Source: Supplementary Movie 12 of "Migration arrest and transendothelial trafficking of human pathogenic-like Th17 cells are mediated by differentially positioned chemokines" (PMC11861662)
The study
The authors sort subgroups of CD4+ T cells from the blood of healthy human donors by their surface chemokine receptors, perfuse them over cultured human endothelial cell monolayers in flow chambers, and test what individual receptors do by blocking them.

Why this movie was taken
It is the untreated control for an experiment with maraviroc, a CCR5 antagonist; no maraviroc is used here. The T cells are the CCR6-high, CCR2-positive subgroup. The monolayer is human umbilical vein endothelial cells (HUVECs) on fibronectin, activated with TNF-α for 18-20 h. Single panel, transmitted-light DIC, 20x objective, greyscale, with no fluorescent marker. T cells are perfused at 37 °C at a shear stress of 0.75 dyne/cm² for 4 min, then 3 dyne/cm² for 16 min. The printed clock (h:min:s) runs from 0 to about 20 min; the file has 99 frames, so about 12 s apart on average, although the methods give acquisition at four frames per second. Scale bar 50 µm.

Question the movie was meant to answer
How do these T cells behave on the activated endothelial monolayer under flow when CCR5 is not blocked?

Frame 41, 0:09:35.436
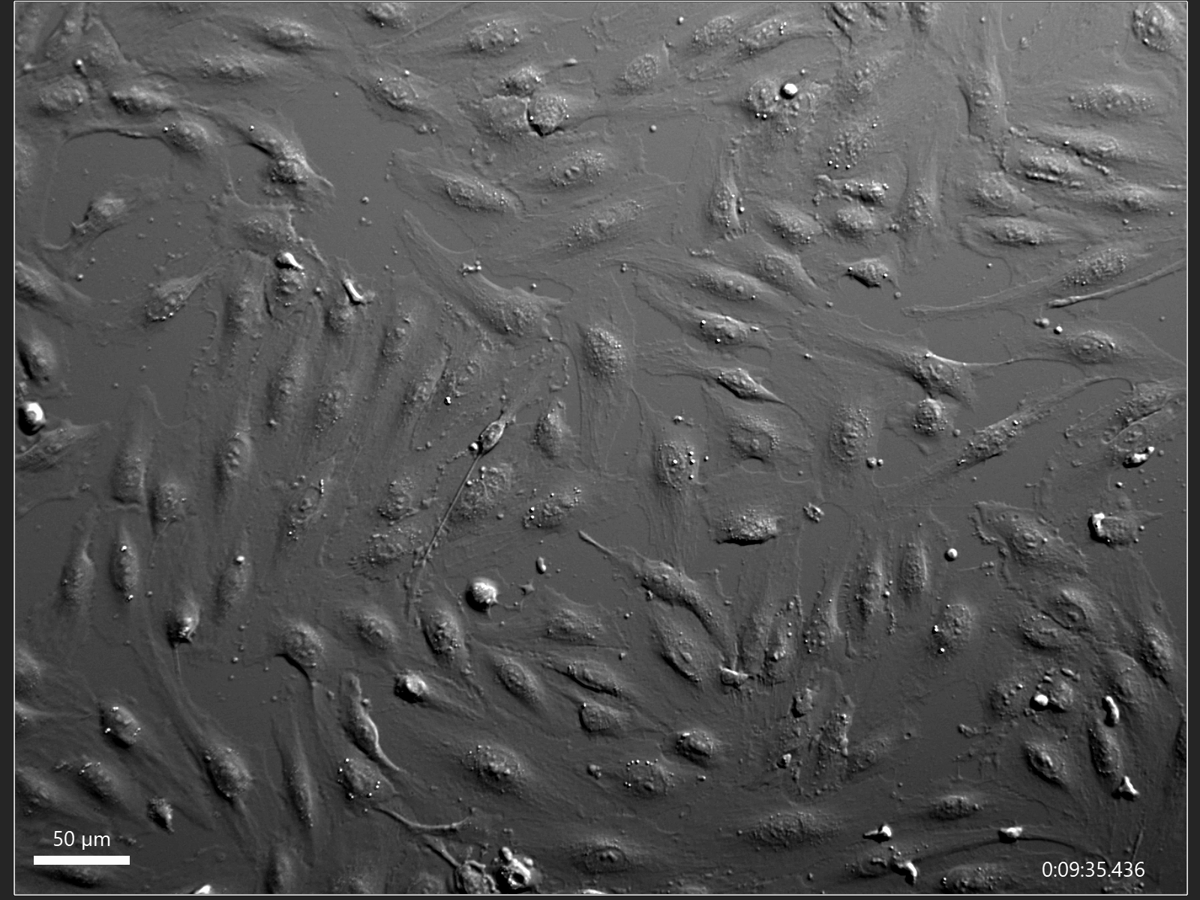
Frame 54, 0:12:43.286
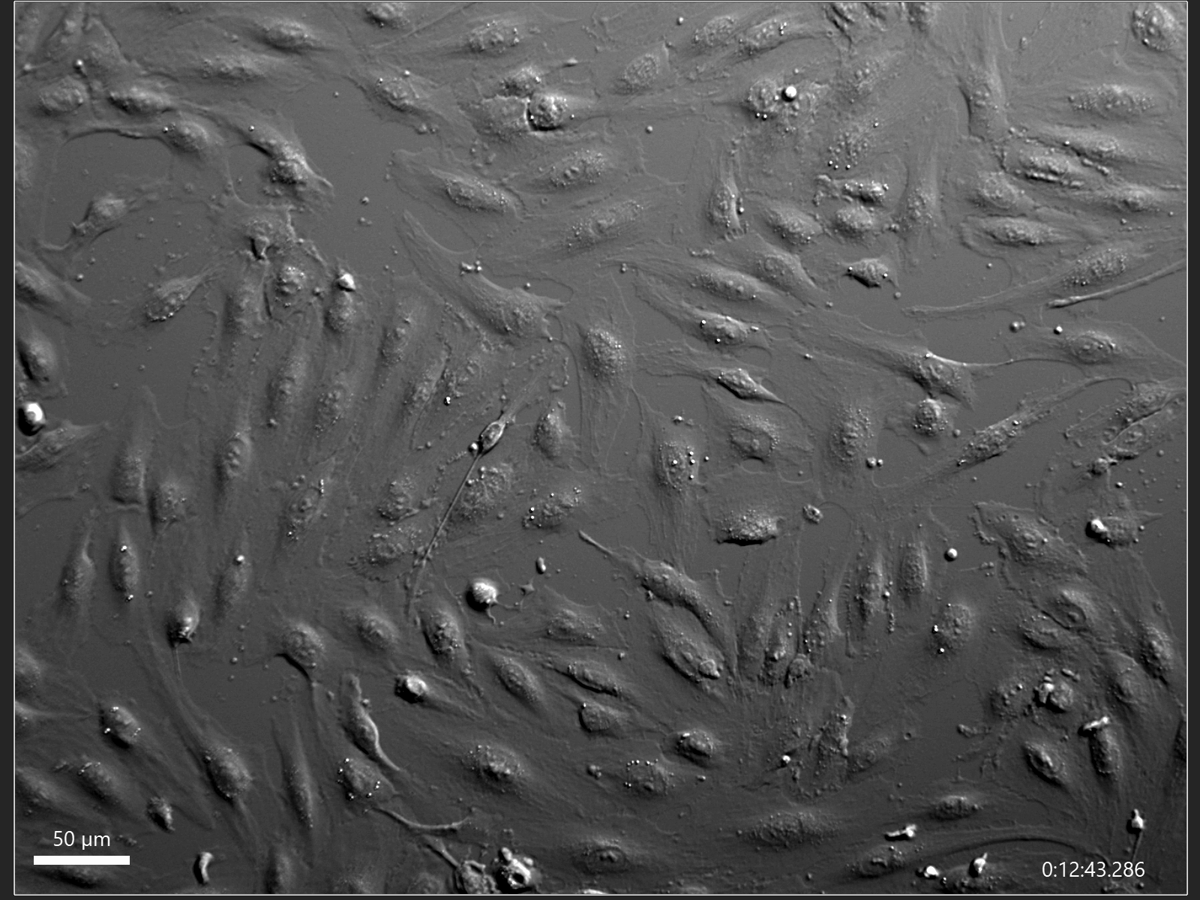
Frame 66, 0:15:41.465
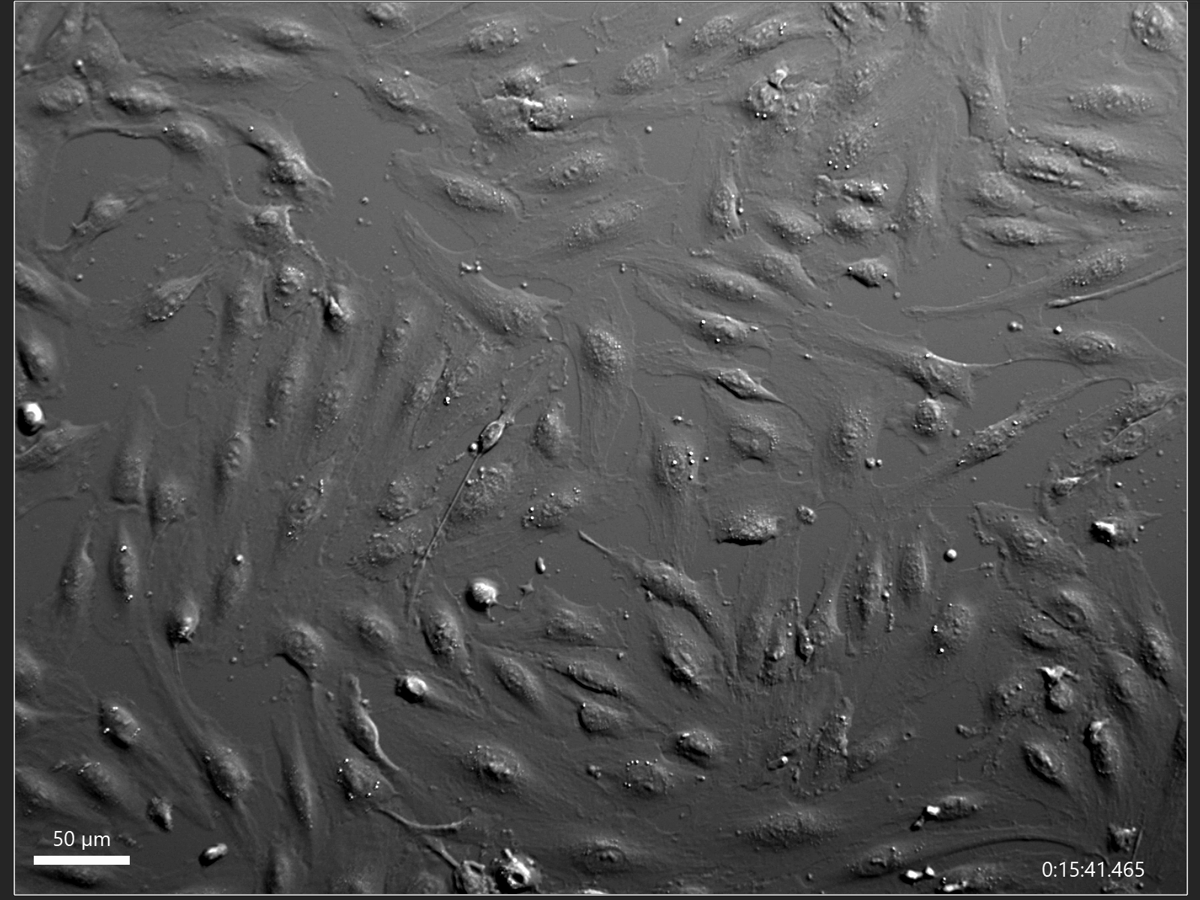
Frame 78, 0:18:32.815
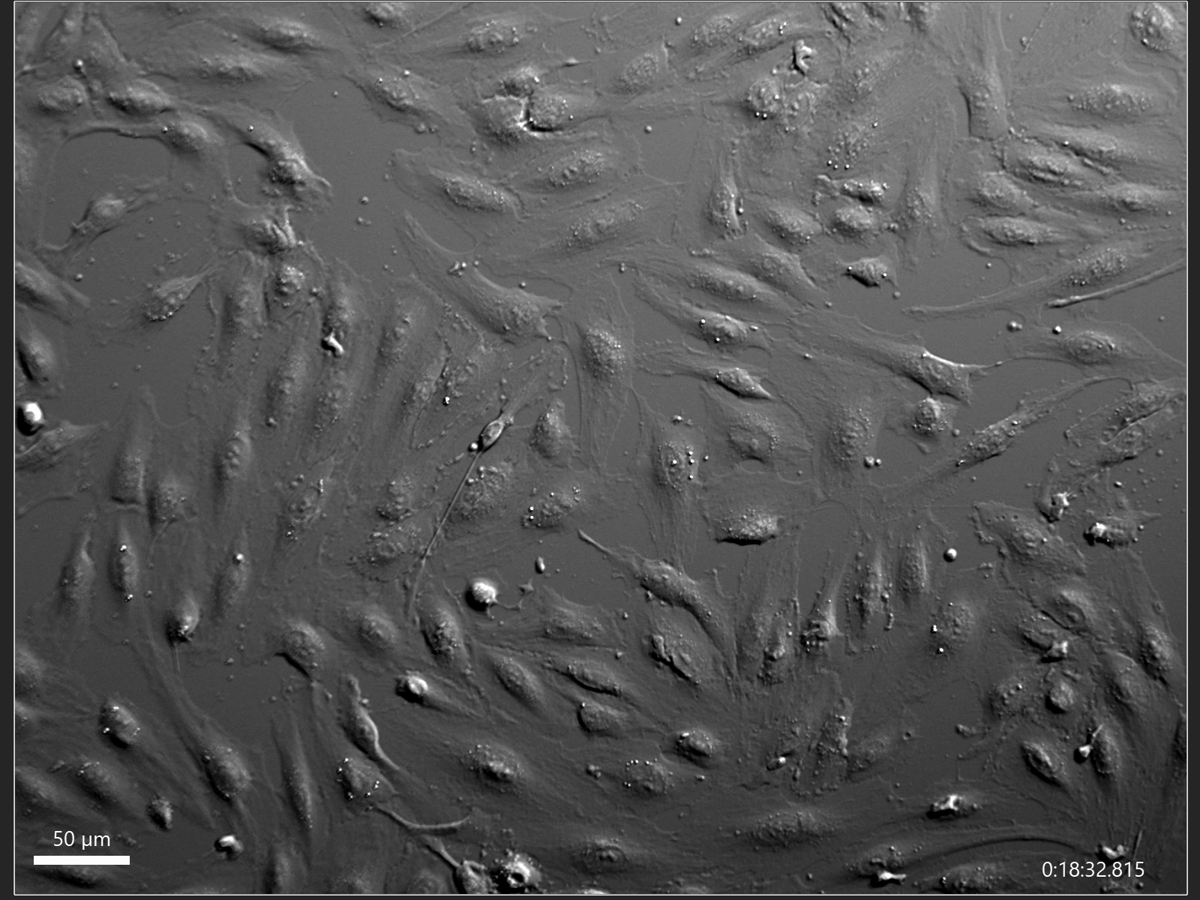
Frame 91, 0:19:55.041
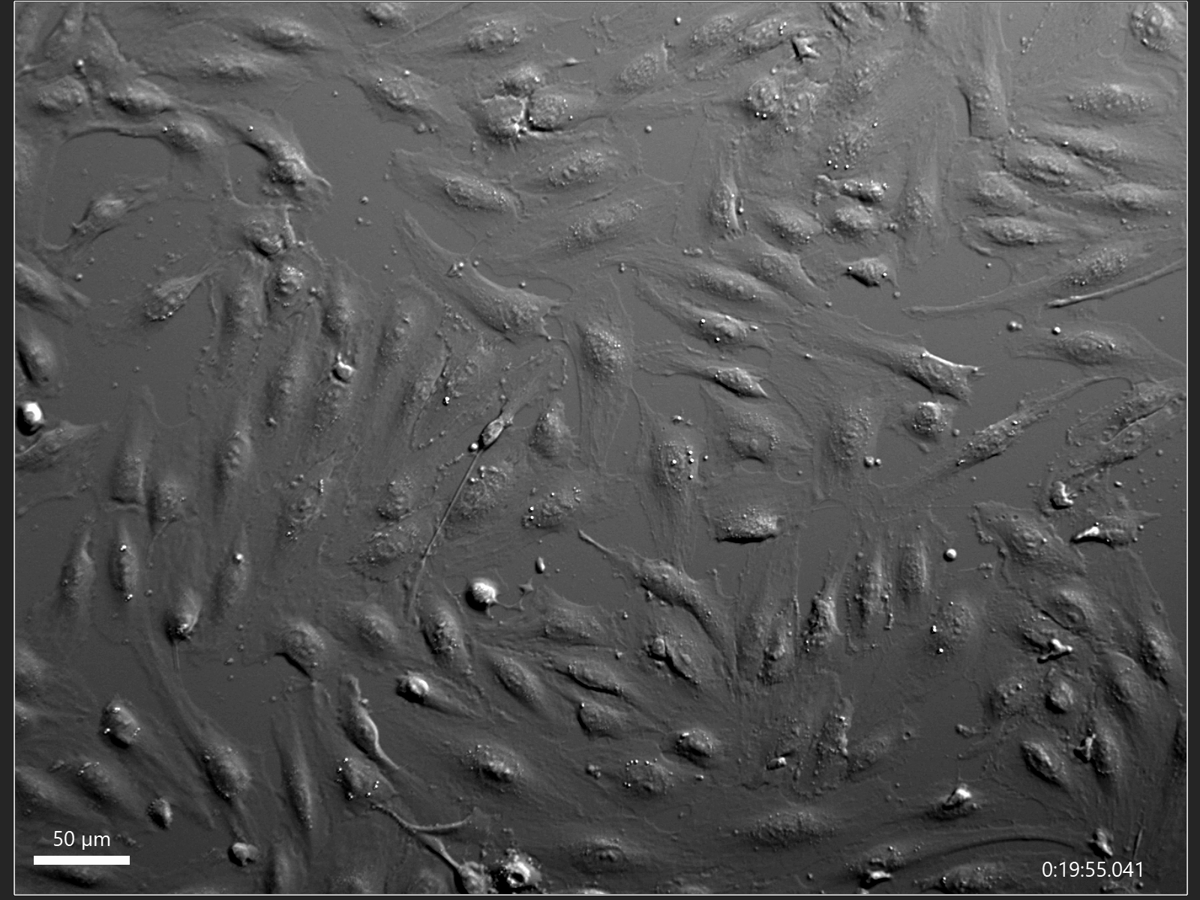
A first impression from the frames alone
A dimmed T cell travels in low relief for minutes, then becomes a bright ridge and regains its shadow at an endothelial margin. Seen: the cell loses its bright relief at about 10.5-12 min, travels about 20 µm along the margin in low relief, turns into a narrow bright ridge with fine wrinkles beside it at about 16:10-17:07, and is compact with a shadow by the end. Inference: this could be reverse migration out of the subendothelial space, an abandoned crossing, or a cell below pushing up the margin. Known: T cells can retract from under endothelium. If it re-emerged, counting a crossing at first dimming would overcount stable transmigration. A cell that flattened on top and then rounded up explains the optics equally well.

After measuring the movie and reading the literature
Dimmed T cell regains contrast, depth unknown
One human T cell that seems to slip under a blood-vessel cell goes dim, crawls on leaving a wrinkled trail, and turns bright again at the far edge; it may well still be underneath and pushing up the sheet, but the movie cannot show depth.

The test that would decide this, knowing how deep the cell lies, cannot be made from these files. What follows separates the sequence, which is seen, from its cause, which is not.

The sequence is real in one cell. A T cell near the right edge crawls with bright relief and a deep shadow until about 11 min, goes grey in stages over frames 47-51, moves left in low relief, lines up along a curved endothelial edge as a narrow bright ridge, and ends compact with a shadow. Bright pixels fall from 59 to 2 and return to 48, while a neighbour stays at 51-79. The big focus jump comes much earlier, although sharpness dips slightly as the ridge forms. Recovery begins gradually near frame 55.

I favour a cell that stays beneath and bunches up at the lamella's edge, at about 62%. The surface along its dimmed path stays altered: 9.5 against a median of 2.2 for random lines and 3.3 and 1.5 on one apical cell's path. The 99th percentile of random lines is 16, the entry scar may contribute, and the apical comparison rests on one cell. I see no exit. Movement of the endothelium itself could not be shown, because the control patch moved as much.

Comparison cells do not settle it. Of three other cells viewed closely in this movie, two regain contrast and one does not clearly; none is proven to have crossed, and all were chosen rather than sampled. Movie 10 has one clear similar cell, Movies 5 and 15 one weak candidate each, and Movie 5 has at least two dimmed cells that stay low. The candidate in Movie 15 is under the CCR2 blocker, where transmigration is almost eliminated, so it hints that cells which never crossed may show such swings. I therefore give shape change on top 12% and re-emergence 13%, and make no claim on how common this is.

The source paper scores crossing as 'stepwise darkening' and plots counts (Fig. 4); I found nothing on later brightening. The nearest opened work, PMC5810271, shows T cells losing the dark shadow beneath endothelium and crawling flattened. What is left as new is small: in one measured cell the shadow returns at an edge. Whether transmigration counts are inflated or deflated, and whether maraviroc matters, is untested. Interference reflection or depth imaging with labelled endothelium would answer it.

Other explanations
1. Re-emergence on the apical side at frames 70-83, about 13%. For: bright relief and dark shadow return; the cell ends compact. Against: no visible exit, gradual onset, the cell stays inside the arc. 
2. Flattening on the apical surface and rounding up, about 12%. For: DIC reads optical gradients, not depth; short contrast swings occur in the left-pair cell and one candidate is seen under BMS22, where the paper finds transmigration almost eliminated, so some swings may occur in cells that never crossed. Against: the lasting trail and furrows. 
3. Partial or abandoned crossing, about 10%. For: a bright rim remains throughout, top-30 intensity averaging 172 or more in every interval. Against: the whole body left the entry site and moved more than 20 µm while dim. 
4. Focus, drift, exposure or compression, about 3%. Against: steady reference cell and registration. For: mild sharpness loss in frames 66-75.

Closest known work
Nearest opened: PMC5810271: T cells on endothelial monolayers under flow, DIC plus interference reflection. Cells above have dark peripheral shadows, cells beneath lack them, then crawl flattened and slowed; TNF-α loosens the confinement; it cites prolonged subendothelial crawling as a possible route to reverse TEM. Same: dimming and crawling beneath in DIC. Left as new: the return of bright relief and shadow in a dimmed cell at an endothelial margin, in one measured cell, cause untested. That return also sits awkwardly with its rule that cells beneath lack the shadow. 
PMC8167051 (opened): neutrophils under HUVEC deform and turn at focal adhesions; different cell and method. 
PMC8437435 (opened): neutrophils enter under protruding endothelial margins. 
PMC5869018 (opened): same 'stepwise darkening' criterion. 
PMC5431648 (abstract only): T cells cross blood endothelium similarly in both directions.

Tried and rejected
Automatic tracking in five movies: the target was split into two tracks and not flagged, and many flags were arriving cells, so no counts are used; output was also cut before M13 and M15. 
Patch registration for displacement of the margin: 1-2 px, but the far control patch moved 2-3 px, so endothelial lifting or displacement by the cell is not shown. 
First window replaced by a check. 
Two 'apical path' values in a check (38 and 23) were set aside because a T cell lay on the line at one time point; they are larger than the trail value. 
Not run: the trail without the entry scar, more apical paths, and a blind count of dimmed cells.

